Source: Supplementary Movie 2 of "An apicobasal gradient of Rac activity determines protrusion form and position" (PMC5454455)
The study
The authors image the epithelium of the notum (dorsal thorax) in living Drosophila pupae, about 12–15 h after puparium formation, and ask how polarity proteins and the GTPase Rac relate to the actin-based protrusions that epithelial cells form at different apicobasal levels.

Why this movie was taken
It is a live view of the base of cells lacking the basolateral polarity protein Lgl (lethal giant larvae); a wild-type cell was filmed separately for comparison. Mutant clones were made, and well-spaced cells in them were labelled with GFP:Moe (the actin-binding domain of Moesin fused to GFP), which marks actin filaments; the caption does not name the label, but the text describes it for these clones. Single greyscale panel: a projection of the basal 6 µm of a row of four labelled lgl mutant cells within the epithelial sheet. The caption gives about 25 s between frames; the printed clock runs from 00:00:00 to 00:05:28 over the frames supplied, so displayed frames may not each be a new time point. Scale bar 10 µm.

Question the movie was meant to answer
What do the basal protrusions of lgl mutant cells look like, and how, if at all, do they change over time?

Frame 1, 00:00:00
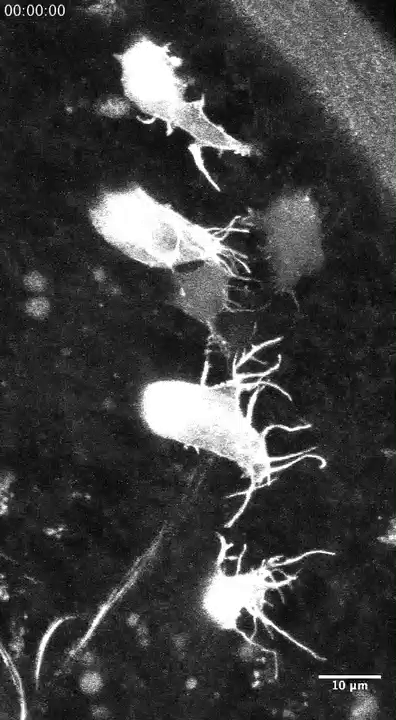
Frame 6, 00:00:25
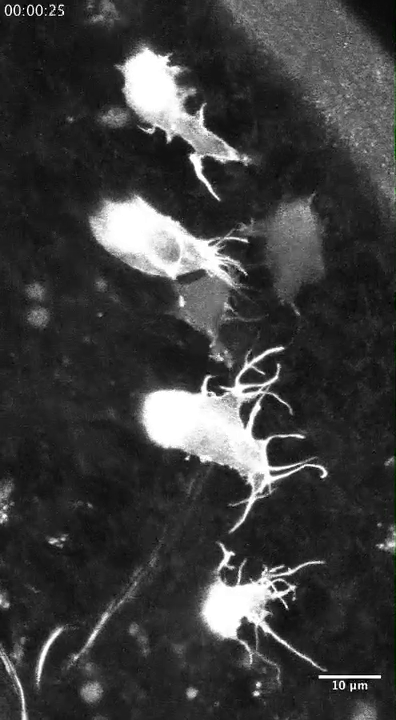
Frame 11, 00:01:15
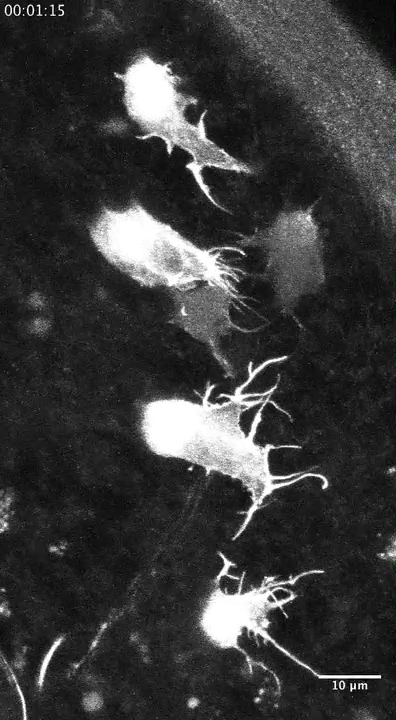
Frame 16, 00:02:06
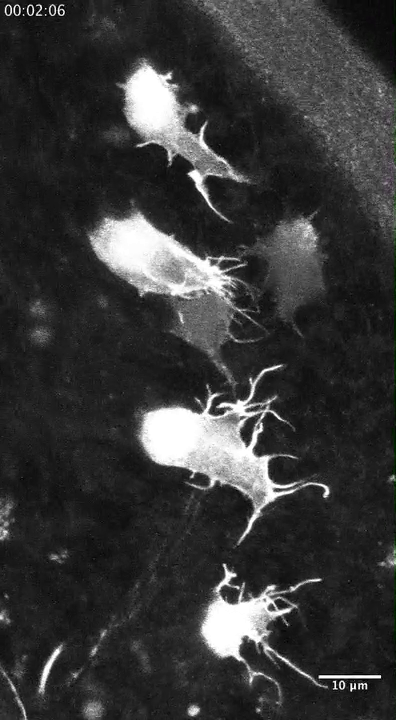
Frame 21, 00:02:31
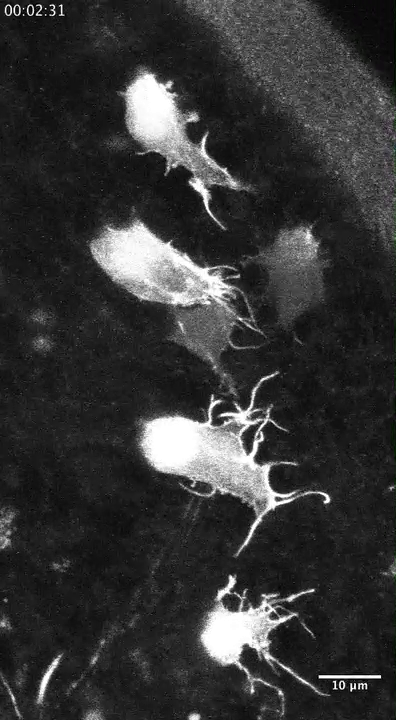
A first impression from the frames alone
One actin focus changes from spot to bar to hook to ring and partly back. A single bright focus stays in the same part of this cell throughout. It is compact in early frames, a short bar by about frames 14-23, a hook by frames 28-31, a small ring about 1-2 µm wide in frames 32-34, and an open, branched hook again from frame 35. A diffuse ruffle would not be expected to keep one site this long. Candidates are a podosome-like or invasive adhesion pressing on the basal lamina, an actin-coated macropinosome, or a small circular ruffle. The shape sequence is seen; identity is a guess.

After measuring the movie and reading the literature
Small actin patch opens into a brief ring
In one fly skin cell, a bright actin patch near the cell's edge stays in place for the whole movie while changing from a blob to a bar, a hook and an almost closed ring about 2 µm wide, then back to a hook; it is probably a curling protrusion or ruffle.

What cannot be tested comes first. This is one structure in one cell of one movie, in a 6 µm projection with a single actin label. Its depth, the cell that makes it, and any dependence on Lgl are unknown; the bright neighbour and the dim cell do not move relative to each other, so motion cannot assign it. The wild-type movie is too bright inside the cell to serve as a control.

What is seen is clear. Near the left margin of the lower dim cell, a bright actin focus is present in 40 of 40 frames, its centre staying within about 1.3 by 0.7 µm after drift is removed. It is a blob, then a 2 µm bar (frames 14-23), a branch and C-shape (24-31), a nearly complete ring (best in 33-34) and an open branched hook to the end. A ring score beats every control window by a clear margin in three frames: 33, 34 and, unexpectedly, 27, where a smaller loop forms. Frame 32, which the first reader called a ring, does not pass, and a gap remains in 33-34. Saturation does not hide an early ring. Actin excess rises through the movie while a control box stays flat, and is highest after the ring opens.

Timing needs care. The clock ticks every third frame, but the images lack the signature of interpolation that a simulated movie shows, and the sister movies tick every frame. The two ring frames span about 17 or about 50 s.

The best account is a short protrusion or ruffle curling near the cell margin. Curled hooks surround it, and one lgl slice in the paper shows an unmarked small loop. The dlg cell has shape-changing actin blobs and bars, though no ring. Against this, the site is long-lived and its actin keeps rising. A macropinocytic cup fits the size, the C-to-ring step and two episodes, but not the reopening, fixed place and lack of a dark lumen, unless it stalled. A podosome fits poorly, since bars and branched hooks are not a dot with a ring. An overlying process remains possible.

The paper's text and Figs 1-5 do not mention the structure. Outside it, fibroblast circular ruffles grow from points into rings and can recur at one place, at larger scale (PMC4289068), and macropinocytic cups and flaps are known (PMC7616836). What is left as new is the time course of one small structure: real, modest, and most likely a variant of ordinary protrusive behaviour. The original z-slices would be the first check.

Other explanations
1. Macropinocytic cup or actin-coated vesicle (about 22%). For: about 2 µm, C-shaped precursor, two ring-like episodes (frames 27 and 33-34), rising actin; cups or flaps closing into micron-sized vesicles are known (PMC7616836). Against: stays at one site for at least 5.5 min, reopens to a hook, no inward movement, no dark lumen. A stalled or failed cup is not excluded.
2. Overlying process or fragment of the bright neighbour or another cell (about 12%). For: 6 µm projection; bright cell nearby; motion does not discriminate. Against: no connecting thread seen.
3. Podosome-like or invasive adhesion (about 7%). For: fixed site, compact start; a thin continuous collagen IV sheet is reported at 14 h (PMC10958205). Against: a bar or branched hook is not a dot-like core with a ring; no matrix or integrin marker; basal level unknown.
4. Artefact of bleaching, saturation, drift, compression or interpolation (about 4%). Against: checks. Compression limits what can be said about exact closure.

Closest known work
Nearest: PMC5454455 (source; opened). Same tissue, probe and genotype, with curled basal protrusions and a loop in a still; left as new is only the time course of one structure.
PMC4289068 (opened in passages): circular dorsal ruffles on fibroblasts grow from points into rings, close, and can reappear at the same place. Same: point to ring and return. Differs: cultured fibroblasts, ring width about 5 µm, free dorsal surface; no long-lived bar or branched hook in passages read.
PMC7616836 (opened in passages): macropinocytic cups and rings; mammalian flaps can fold back. Differs: no epithelial tissue example in passages read; closure gives a vesicle.
PMC11001887 (opened in passages): membrane ruffles of Drosophila follicle cells at the basal side; no isolated ring in passages read.
PMC10958205 (opened in passages): notum basement membrane timing only.
The group's 2010 notum paper (the source's ref. 5) was searched for and not found; not read.

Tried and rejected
- Saturation hiding an early ring: rejected.
- Interpolated or repeated frames: rejected with a simulated positive control.
- Drift-made shape change: rejected after registration.
- Noise or bleaching inflating the signal rise: rejected by a control box.
- First ring fit: it scored the open hook of frame 36 like the ring, so it was replaced by a stricter score with control windows; that score rejects frames 32 and 36 and adds frame 27.
- Motion to assign the focus to one cell: failed, cells move together.
- Bleaching to settle the frame interval: not decisive.
- Ring in the right-hand dim cell: none seen.

